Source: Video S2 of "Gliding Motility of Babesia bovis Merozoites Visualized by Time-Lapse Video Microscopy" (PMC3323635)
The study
The authors grow Babesia bovis (Texas strain), a single-celled parasite of cattle red blood cells, in cultured bovine red cells. They use time-lapse confocal microscopy to ask how merozoites, the stage that infects red cells, behave outside and inside those cells.

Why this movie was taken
To follow the body of individual merozoites using an internal landmark. Cultured infected red cells were incubated with MitoTracker Red, washed and placed on a glass slide at room temperature, with no inhibitor mentioned. Red marks the parasite mitochondria; grey is the transmitted-light image, in which the large cells are bovine red blood cells. The study uses GFP-expressing parasites, but no green channel is evident here and the paper does not say whether this sample was the GFP line. Single panel. The printed clock runs from 0 to about 2 min 53 s; playback is stated as 2.8× real time. Scale bar 10 µm.

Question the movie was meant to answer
Do merozoites outside red cells change position or orientation over time, and if so, in what manner?

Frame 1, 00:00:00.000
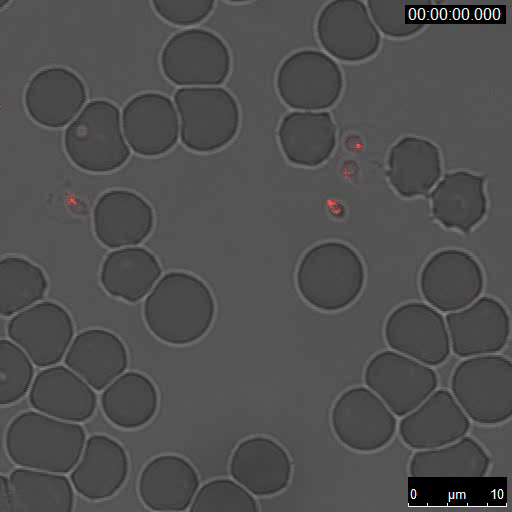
Babesia bovis merozoites must find and enter a new red cell after leaving the old one, and here at least four appear to lie outside host cells: three strung out between a chain of red cells and a crenated pair, and one beside another red cell. Each is about 2 µm long, against roughly 6-7 µm for the erythrocytes. In related apicomplexans, zoites have no flagella for locomotion; surface adhesins gripped by an actin-myosin motor beneath the membrane drive gliding, and an apical end carrying secretory organelles leads invasion.

MitoTracker accumulates in mitochondria with a membrane potential, so the signal suggests these parasites were energised when stained, though retained dye does not prove they are still vigorous. Mature bovine red cells lack mitochondria, which leaves the parasite organelle standing out. In the merozoite nearest the isolated round red cell, the signal is concentrated toward one side and end of a dark, compact body. That asymmetry makes it a landmark: turning of the body should swing the mitochondrion around, whereas drift would carry both along together.

Most erythrocytes are smooth; the crenated pair probably reflects local stress, from slide conditions or perhaps parasites. One frame cannot show whether any merozoite is moving, or which end is apical.

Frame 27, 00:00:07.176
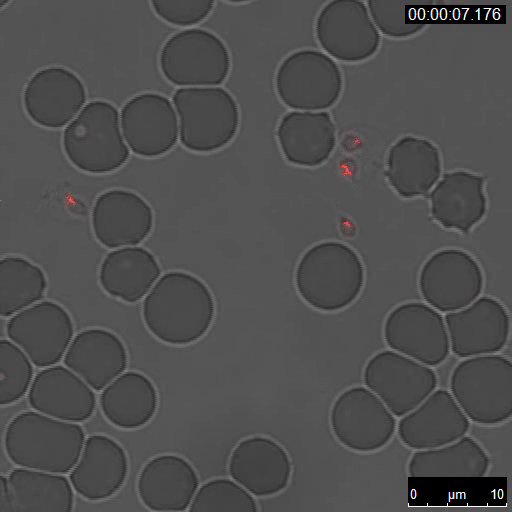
One merozoite, the one nearest the isolated round red cell, travels about 2 µm toward that cell, roughly one body length, and stops just short of contact. Most of the shift falls between about 1 and 4.5 s, at roughly 0.5 µm/s, and then it slows sharply. The other three merozoites and the red cells hold their places, so bulk flow is unlikely. This burst fits active gliding, probably driven by the actin-myosin motor, although a local tug or release from the glass is not excluded.

Its mitochondrion starts at the trailing end, dims as the body moves, then reappears as a bright band nearer mid-body, while the body's long axis steepens. This suggests that the parasite turned or rolled as it advanced, but the organelle leaving and re-entering the thin confocal plane would look similar. The middle merozoite of the row brightens without travelling, perhaps for the same reason. Nothing yet shows attachment, or that the approach is directed at the host cell.

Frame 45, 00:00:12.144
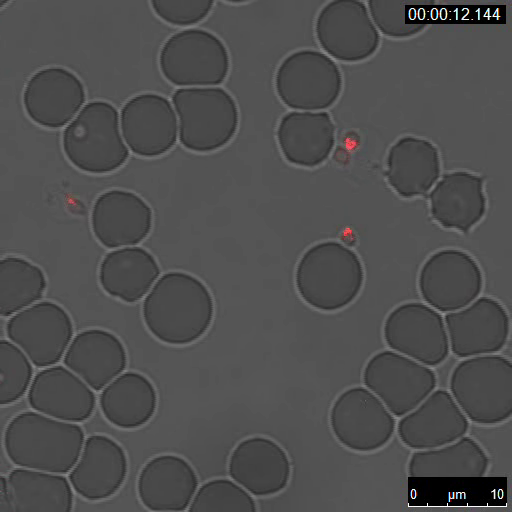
The merozoite beside the isolated red cell has closed the remaining gap and now appears to touch it, so its earlier stop was a pause. It held still until about 8.8 s, then advanced roughly 0.7 µm within about a second and barely moved afterwards. Its mitochondrion brightens and sits at the end away from the host cell. If the organelle lies toward the rear, the apical end may face the erythrocyte, but that end is not marked. The red cell does not dent or wrap, so this is contact, not visible invasion.

The middle merozoite of the row now moves too, about 1.3 µm in small steps, until it abuts its upper neighbour near a red cell. Its body looks smaller and its mitochondrial signal shrinks to a faint outline, probably because it tilted or rolled and took the organelle out of focus; abrupt dye loss is less likely. The upper merozoite's mitochondrion shifts from its outer side toward this neighbour, suggesting rotation nearly in place. Such individual movements, with the fourth merozoite almost still, favour active motility over flow.

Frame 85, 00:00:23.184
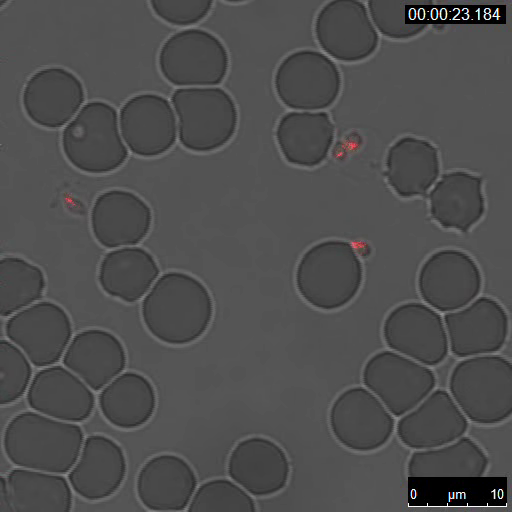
The merozoite at the isolated red cell now creeps along the host surface and pulls its membrane out of shape. It shifts little until about 15.5 s, then moves roughly 1.2 µm around the rim by 23 s, slower than its first burst. Its mitochondrion starts at the end facing away from the erythrocyte but finishes at the end beside it, trailing, while the darker end points obliquely outward. The body has therefore swung by something like 60° rather than merely drifting, which weakens my suggestion that it was presenting its apical end for entry.

From about 19 s the round host grows a corner toward the parasite's mitochondrial end, standing about 0.5 µm proud of its circle by 23 s, and flattens slightly under the body. The cell as a whole does not move. A local tent at the trailing end suggests adhesion strong enough to drag flexible membrane, probably through surface adhesins moved by the motor. In malaria merozoites, such deformation accompanies surface gliding before invasion (PMC13212327). No entry is visible.

The middle merozoite's mitochondrion reappears by about 14 s, supporting rotation or a focus change over dye loss. It and its upper neighbour otherwise stay put, and the fourth hardly moves.

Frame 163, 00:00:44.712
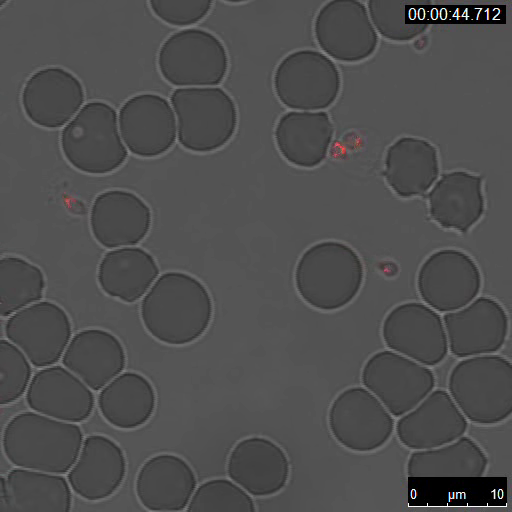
The merozoite at the isolated red cell lets go without entering. It first continues around the rim for about 1.6 µm until 34 s, pauses until about 37.5 s, then leaves, speeding up to roughly 0.35 µm/s and opening a gap of about 1.5 µm. The corner it had raised in the host travels with it around the rim, then shrinks as the grip loosens, and the cell is close to round again by 44.7 s. The membrane therefore deforms elastically, and the attachment was reversible.

As the parasite leaves, a narrow dark tail reaches from its rear to the host rim between about 38 and 41 s, then trails free. This is probably the last adhesive contact being stretched, either parasite tail or drawn-out membrane. The mitochondrion faces the erythrocyte during departure and the broad dark end leads, as in the first burst, so a fixed polarity is likely, with the dark end probably anterior. Malaria merozoites also glide with their broader, apical end in front (PMC13212327), but no apical marker confirms it here. Gliding probably carried it off; diffusion after detachment is not excluded.

A fifth merozoite, weakly labelled and at first mostly hidden by the clock, follows another red cell's rim for about 2 µm, so surface-following is not unique. In the paired merozoites, the mitochondrial signals converge, then separate by 44.7 s while the bodies barely shift, suggesting rolling in place or focus changes. The fourth stays put.

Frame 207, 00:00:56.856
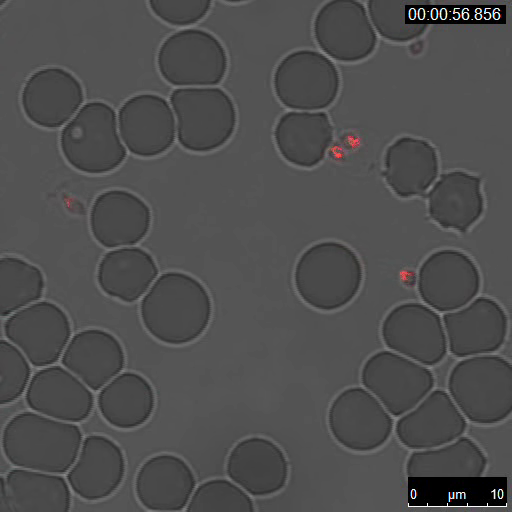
The merozoite that left the isolated red cell crosses the open gap and reaches a second red cell. It covers about 2 µm on a smooth, nearly straight path, slowing from roughly 0.3 to 0.2 µm/s until about 53 s. It then almost halts, with its dark end touching the new host or within a few tenths of a micrometre. Its mitochondrion stays at the rear throughout, strengthening the case that the dark end is anterior. The organelle's brightening probably reflects a slight roll or focus change.

Diffusion is now less likely: a free body this small should turn randomly within several seconds, whereas this one keeps its heading. Gliding, with adhesins pulled rearward, fits better. The target may simply lie in its path. The new host is undented, so no invasion is visible.

The fifth merozoite creeps about 0.6 µm along its red cell. In the paired parasites, the upper mitochondrion brightens by 46 s with little body movement; the fourth stays put.

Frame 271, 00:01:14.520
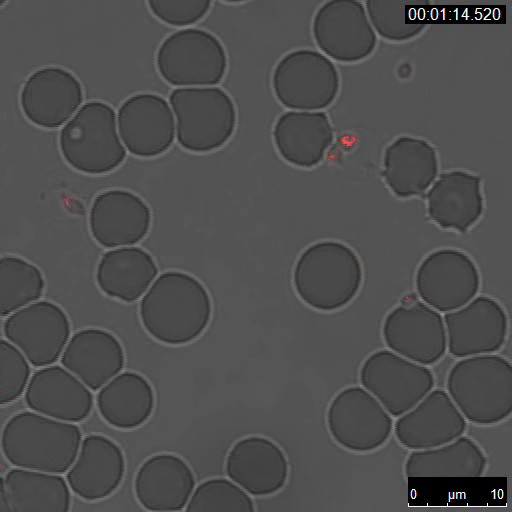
The travelling merozoite does not settle where it met the second red cell; it turns along the rim and follows it into the notch with a neighbouring erythrocyte. By about 59.6 s its dark end points along the surface with the mitochondrion behind, again consistent with a dark anterior. It creeps roughly 0.5 µm until 63 s, speeds up to about 0.3 µm/s until 68.5 s, then nearly stops. This resembles gliding on weak, renewable adhesions, with host curvature steering the parasite and the notch perhaps trapping it.

Its body looks smaller and the mitochondrial signal dims from about 65 s, probably through tilting or leaving focus; bleaching alone is unlikely because the paired merozoites stay bright then. Neither host is clearly wrapping it, so invasion remains unproven.

The fifth merozoite also leaves its red cell, moving about 2.7 µm into open medium, so detachment is not peculiar to one parasite. In the pair, the lower mitochondrion fades while the upper brightens, suggesting independent rolling or focus changes. The fourth stays put.

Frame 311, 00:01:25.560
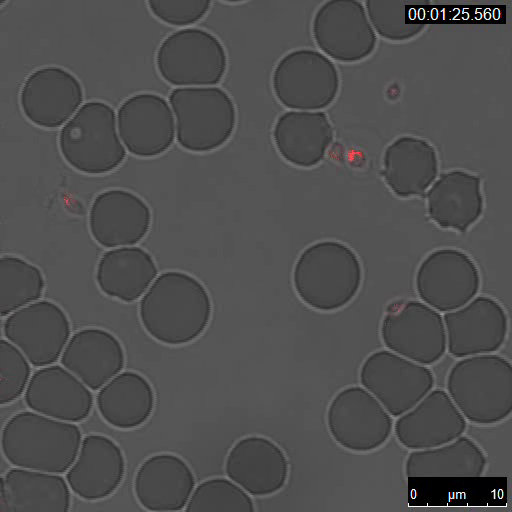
The travelling merozoite works its way out of the notch, so my suggestion that the notch trapped it was wrong. It moves about 1.5 µm along the neighbouring erythrocyte, mostly by 78 s, then slows to almost no movement with its body stretched along that surface. It does not simply ride on a smooth rim: the host's edge gives way beneath it, leaving a furrow about 0.6-0.7 µm deep in which the body lies nearly flush with the cell outline. Some of that depth could be overlap in projection. A side-on posture still fits surface gliding with strong adhesion better than entry led by the apical end, and the host does not close over it.

In the pair, the upper merozoite now travels as well. After about 78 s it swings roughly 2 µm around its nearly stationary partner. Its mitochondrion gathers at the rear while the darker part leads, so a second parasite shows the same apparent polarity. Active gliding is likely, though pivoting about a contact with the partner is possible.

The fifth merozoite covers about 2.4 µm through open medium, fastest between roughly 82 and 84 s, then pauses. Its mitochondrion becomes visible during that advance, probably through rolling or a focus change. A red cell is evidently not needed as a track; the glass could provide traction. The fourth stays put.

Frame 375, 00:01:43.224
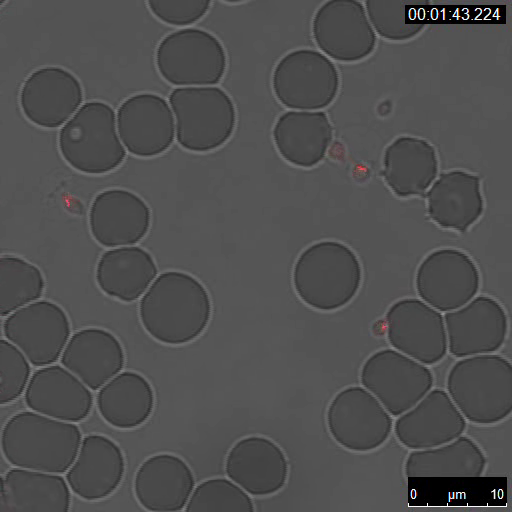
The travelling merozoite keeps crawling over the same red cell without entering. It waits until about 88 s, moves roughly 2 µm around the rim by 97 s, peaking near 0.3 µm/s, then stops and swings from side-on until its dark end points outward and its mitochondrion lies next to the host. If the dark end is anterior, this is the wrong posture for invasion; it resembles the pose before its earlier release. The furrow moves with the parasite: the rim where it had lain springs back and bulges slightly, while the edge under its new position is flattened by about 0.6 µm. Its grip therefore presses or pulls this flexible membrane wherever it sits, and the host recovers behind it.

In the pair, the outer merozoite's mitochondrion changes outline with little travel until 97 s, suggesting rolling. It then departs, covering about 1.7 µm with the mitochondrion behind. From about 101.5 s a thin strand carrying MitoTracker signal spans the widening gap to its partner, and is already fading at the end. A brief tether therefore joined them, perhaps drawn-out parasite membrane; the travel continues as it stretches, so pivoting alone does not explain it.

The fifth creeps about 1.8 µm as its signal fades, too slowly to exclude diffusion. The fourth stays put.

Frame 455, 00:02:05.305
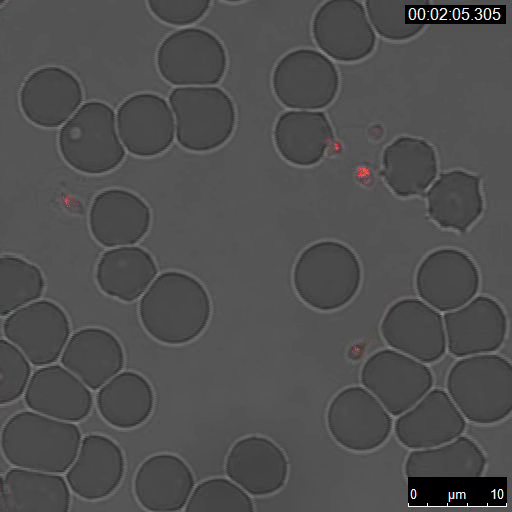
The travelling merozoite releases a host for the second time, while a merozoite at another red cell may be starting to enter. The traveller stays at the rim until about 107 s, then pulls away, covering roughly 3 µm at an average of under 0.2 µm/s and passing the adjacent red cell without settling. Its mitochondrion stays on the host-facing, trailing side, as its pose predicted, which strengthens the case that the dark end is anterior. As the grip slackens, the flattened host springs out by about 0.6 µm, back to its earlier reach; a corner points at the parasite's rear until about 116 s, then blunts. That is recoil of a dent with a brief tug, not a lasting bulge. By 124-125 s a thin labelled tail stretches from the parasite's rear toward the abandoned cells.

The fifth merozoite moves about 2.5 µm toward the crenated pair on a fairly steady heading until 118 s, then stops, so gliding now looks likelier than diffusion. In the former pair, the outer mitochondrion dims, then brightens, with little travel. Its partner's main signal gathers on the side away from the neighbouring red cell, as expected if its anterior faces that cell. From about 118 s a second, fainter part reaches across the host rim, and the angular host begins to round up. This may be the start of invasion, though overlap is possible. The fourth stays put.

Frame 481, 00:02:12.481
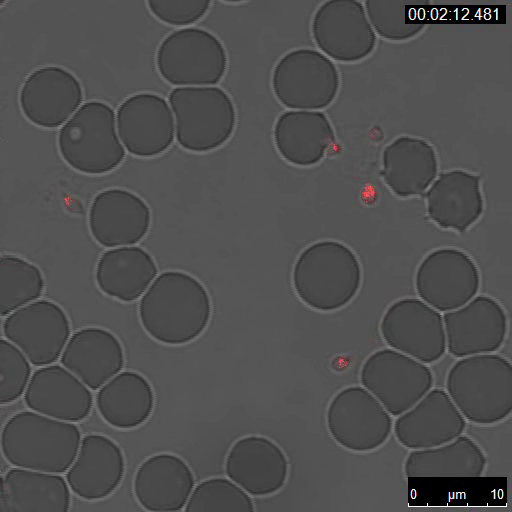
The outer merozoite of the former pair resumes gliding and skirts the crenated red cells without attaching. It lingers until about 126 s, then covers roughly 2 µm at about 0.3 µm/s, fairly directly apart from a brief slowing. Its mitochondrion stays behind and the darker end leads, even as its signal spreads, matching its earlier departure. A sustained heading with fixed polarity favours motor-driven gliding, probably using the glass for traction.

The travelling merozoite also moves about 2 µm farther into open medium, still trailing its tapered tail. The weakly labelled strand behind it stretches until about 127 s, then parts; a speck of signal stays near the abandoned red cells and the tail shortens into the body. The same kind of rear tail followed its first release, so the narrow end is probably posterior and polarity has not reversed. The mitochondrion fades and returns near mid-body, probably by rolling or defocus.

The other partner stays lodged at its red cell. Its host-side signal still bridges the rim and the host edge turns inward beside it, forming a notch, but it goes little deeper yet. The fifth and fourth merozoites hold position, again arguing against a field-wide current.

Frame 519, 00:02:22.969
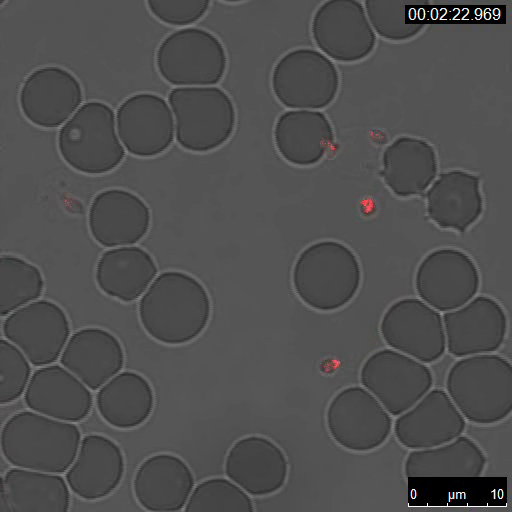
The partner left at the red cell's rim now appears to be entering its host. Between about 132 and 139 s part of its MitoTracker signal moves inward until the front lies about 1 µm inside the rim, and the share within the cell's outline rises from under a tenth to roughly 0.4. A dark cap, probably the posterior, remains outside a notch, and the formerly angular host has become rounder. Signal advancing through a notch while the body outside shrinks fits invasion through a narrow junction better than chance overlap, although one optical plane cannot exclude a parasite sliding over the cell. Babesia divergens likewise dents its host and moves inward within about a minute (PMC6148197).

The outer merozoite of the former pair is still gliding but running down: it advances about 1.3 µm past the crenated cells into open medium, near 0.2 µm/s until about 136 s and then about half that. Its mitochondrion contracts to a compact, briefly ring-like signal, suggesting that it rolls or tilts.

The travelling merozoite drifts slowly, about 1.2 µm in all; its mitochondrion brightens on the side facing the red cells, with the dark end ahead, as on earlier runs. The fifth merozoite stays put but looks longer, its darker end toward the crenated cell. The fourth's signal fades without travel, through rolling, defocus or perhaps dye loss.

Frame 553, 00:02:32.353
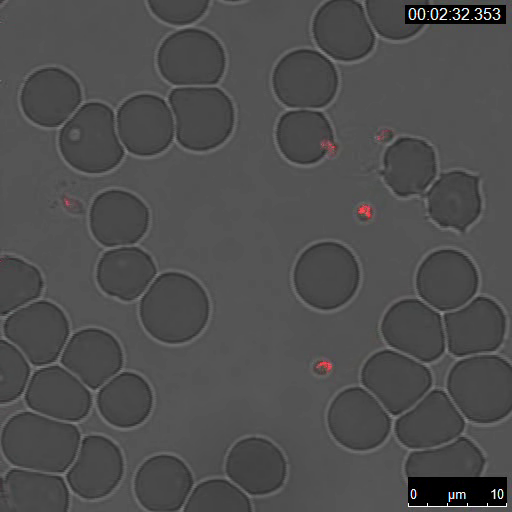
The merozoite at the red cell's rim continues its probable entry slowly. The share of its MitoTracker signal within the host outline rises a little further, to somewhat over half, its front stays about 1 µm deep, and the dark cap outside shrinks as the host's edge draws around it. Most of the inward shift came earlier, so this looks like the later, slower part of internalisation.

The two parasites in open medium are still creeping, but more slowly. The travelling merozoite covers about 0.8 µm away from the red cells, slightly faster before about 145 s. The outer one makes about 0.7 µm toward the isolated round red cell, below 0.1 µm/s. Their headings persist, but weak gliding cannot be separated from drift at this speed. Each mitochondrion stays mainly on the trailing side, and its outline reshapes, suggesting slight rolling.

The fifth merozoite resumes movement, advancing about 0.8 µm, mostly by 149 s, until it reaches or nearly touches the crenated cell. Its dark end leads and its mitochondrion trails; the body then looks shorter and rounder, as if tilting upright. This could be attachment with reorientation, but the host shows no further deformation, so invasion there is not evident. The fourth's signal brightens again without travel, so its earlier fading was probably rolling or defocus, not dye loss.

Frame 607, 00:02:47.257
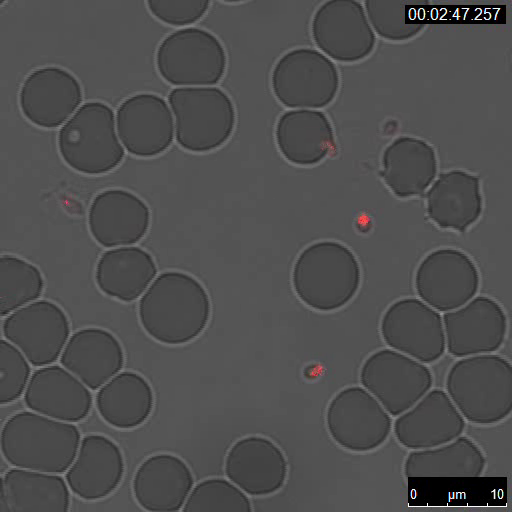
The outer merozoite of the former pair restarts after appearing to run down, so its slowdown was a pause and not exhaustion. It stays almost still until about 162 s, then moves roughly 0.9 µm toward the isolated red cell, reaching about 0.2 µm/s after 164 s. Its mitochondrion gathers into a compact spot at the rear while the dark end leads. This stop-and-go pattern probably reflects intermittent engagement of adhesins and motor with the glass.

The travelling merozoite creeps about 1 µm farther into open medium, below 0.1 µm/s. Its body looks longer by the end, with the dark end ahead and the mitochondrion behind, which suits slow gliding better than random drift.

The rim parasite settles deeper: about 0.7 of its signal lies within the host outline by 160 s, and then it stays there. The dark cap outside is nearly gone and the bright edge of the rounded host runs past the parasite's outer end, so internalisation looks mostly complete, unless the parasite lies over or under the cell.

The fifth merozoite shifts about 1 µm, mostly late, skirting and slightly leaving the crenated cell, so its apparent attachment was not lasting. Its mitochondrion trails until about 164 s, then fades to a trace while the body stays visible, probably by rolling or defocus. The fourth stays put.

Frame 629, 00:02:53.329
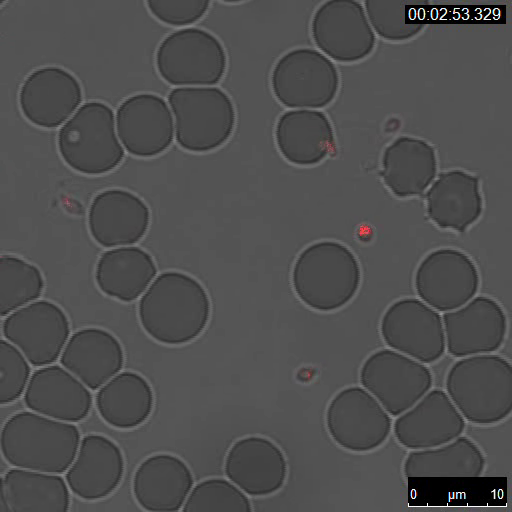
The outer merozoite of the former pair keeps gliding, covering about 1 µm at a fairly even 0.15-0.2 µm/s. It nears the flank of the isolated red cell but is still about 1.7 µm clear of it, on a heading that would at most graze the rim, so it is probably not homing on it. Its mitochondrion shifts from the rear over most of a rounder-looking body, suggesting that the parasite tilts upright while advancing.

The travelling merozoite moves about 0.8 µm, mostly after 170 s, with its dark end leading. Its signal shrinks to a small spot near mid-body, probably through rolling or defocus. The fifth creeps about 0.3 µm farther from the crenated cell, and the fourth stays put. The rim parasite's signal remains mostly inside the outline of its rounded host and dims slightly, with no sign of backing out.

Across the movie, extracellular merozoites change both position and orientation: several make stop-and-go movements over hosts or glass, often with the mitochondrion trailing. They tent or furrow the red cells they cross, and some let go, sometimes drawing out a thin tail, while one probably enters its host. This fits motor-driven gliding on reversible adhesions, though neither motor nor adhesins were tested.

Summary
Extracellular *B. bovis* merozoites must find and enter a new red cell. In related parasites they glide, with a submembrane actin-myosin motor pulling surface adhesins rearward. That mechanism fits this movie but was not tested. One merozoite moved toward an isolated red cell from about 1 s, touched it by 12 s, crept around its rim while raising a corner of about 0.5 µm in the membrane, and left by 45 s. It reached a second cell by 57 s, furrowed a neighbour, pulled away after 107 s trailing a thin tail, and ended about 17 µm from its start. A second parasite swung around its partner after 78 s, left at about 97 s with a brief strand between them, and glided on through open medium, pausing at times. That partner, at another red cell's rim, probably invaded: its signal reached across the rim from about 118 s, moved inward after 132 s and was mostly inside the outline by 160 s. A fifth left its host by 75 s, reached the crenated pair and moved off again. A fourth barely moved, and the red cells kept their places, which argues against bulk flow.

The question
Yes: merozoites outside red cells changed both position and orientation. They moved in bursts of about 0.2-0.5 µm/s separated by pauses, along host rims and through open medium, often with the mitochondrion trailing. The frames at 0, 44.7, 85.6, 143 and 173 s show the displacement; intervals 12-23 s and 88-103 s show turning against a host. The answer is clear that they move and reorient, but partial on manner. Sustained headings, fixed polarity and deformed hosts favour active gliding, yet one confocal plane cannot separate rolling, tilting and defocus, or show helical turning. Some slow stretches could be drift, and not every parasite travelled.

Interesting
1. The mitochondrion usually trails in at least three moving merozoites, and in one the narrow end draws out a tail behind it (38-41 and 124-127 s). The organelle may sit posteriorly, giving a live polarity marker. I am moderately confident. Test: co-image an apical-organelle marker in fast 3D.

2. A merozoite tents and furrows hosts by about 0.5-0.7 µm and then releases them, and the membrane springs back. Deformation before invasion is known in malaria parasites (PMC13212327), and *B. divergens* also deforms red cells it fails to enter (PMC6148197). This could be host sampling or failed invasion; deformation and release are clear, their purpose is not. Test: cytochalasin D, adhesin-blocking antibodies, and traction measurements with optical tweezers.

3. The partner left at the rim probably enters its red cell (about 118-160 s): its signal passes a notch to about 1 µm inside, the body outside shrinks and the angular host rounds up. Lying over or under the host is the alternative. Confidence in entry is moderate to good. Test: z-stacks with a labelled red-cell membrane, followed for longer.

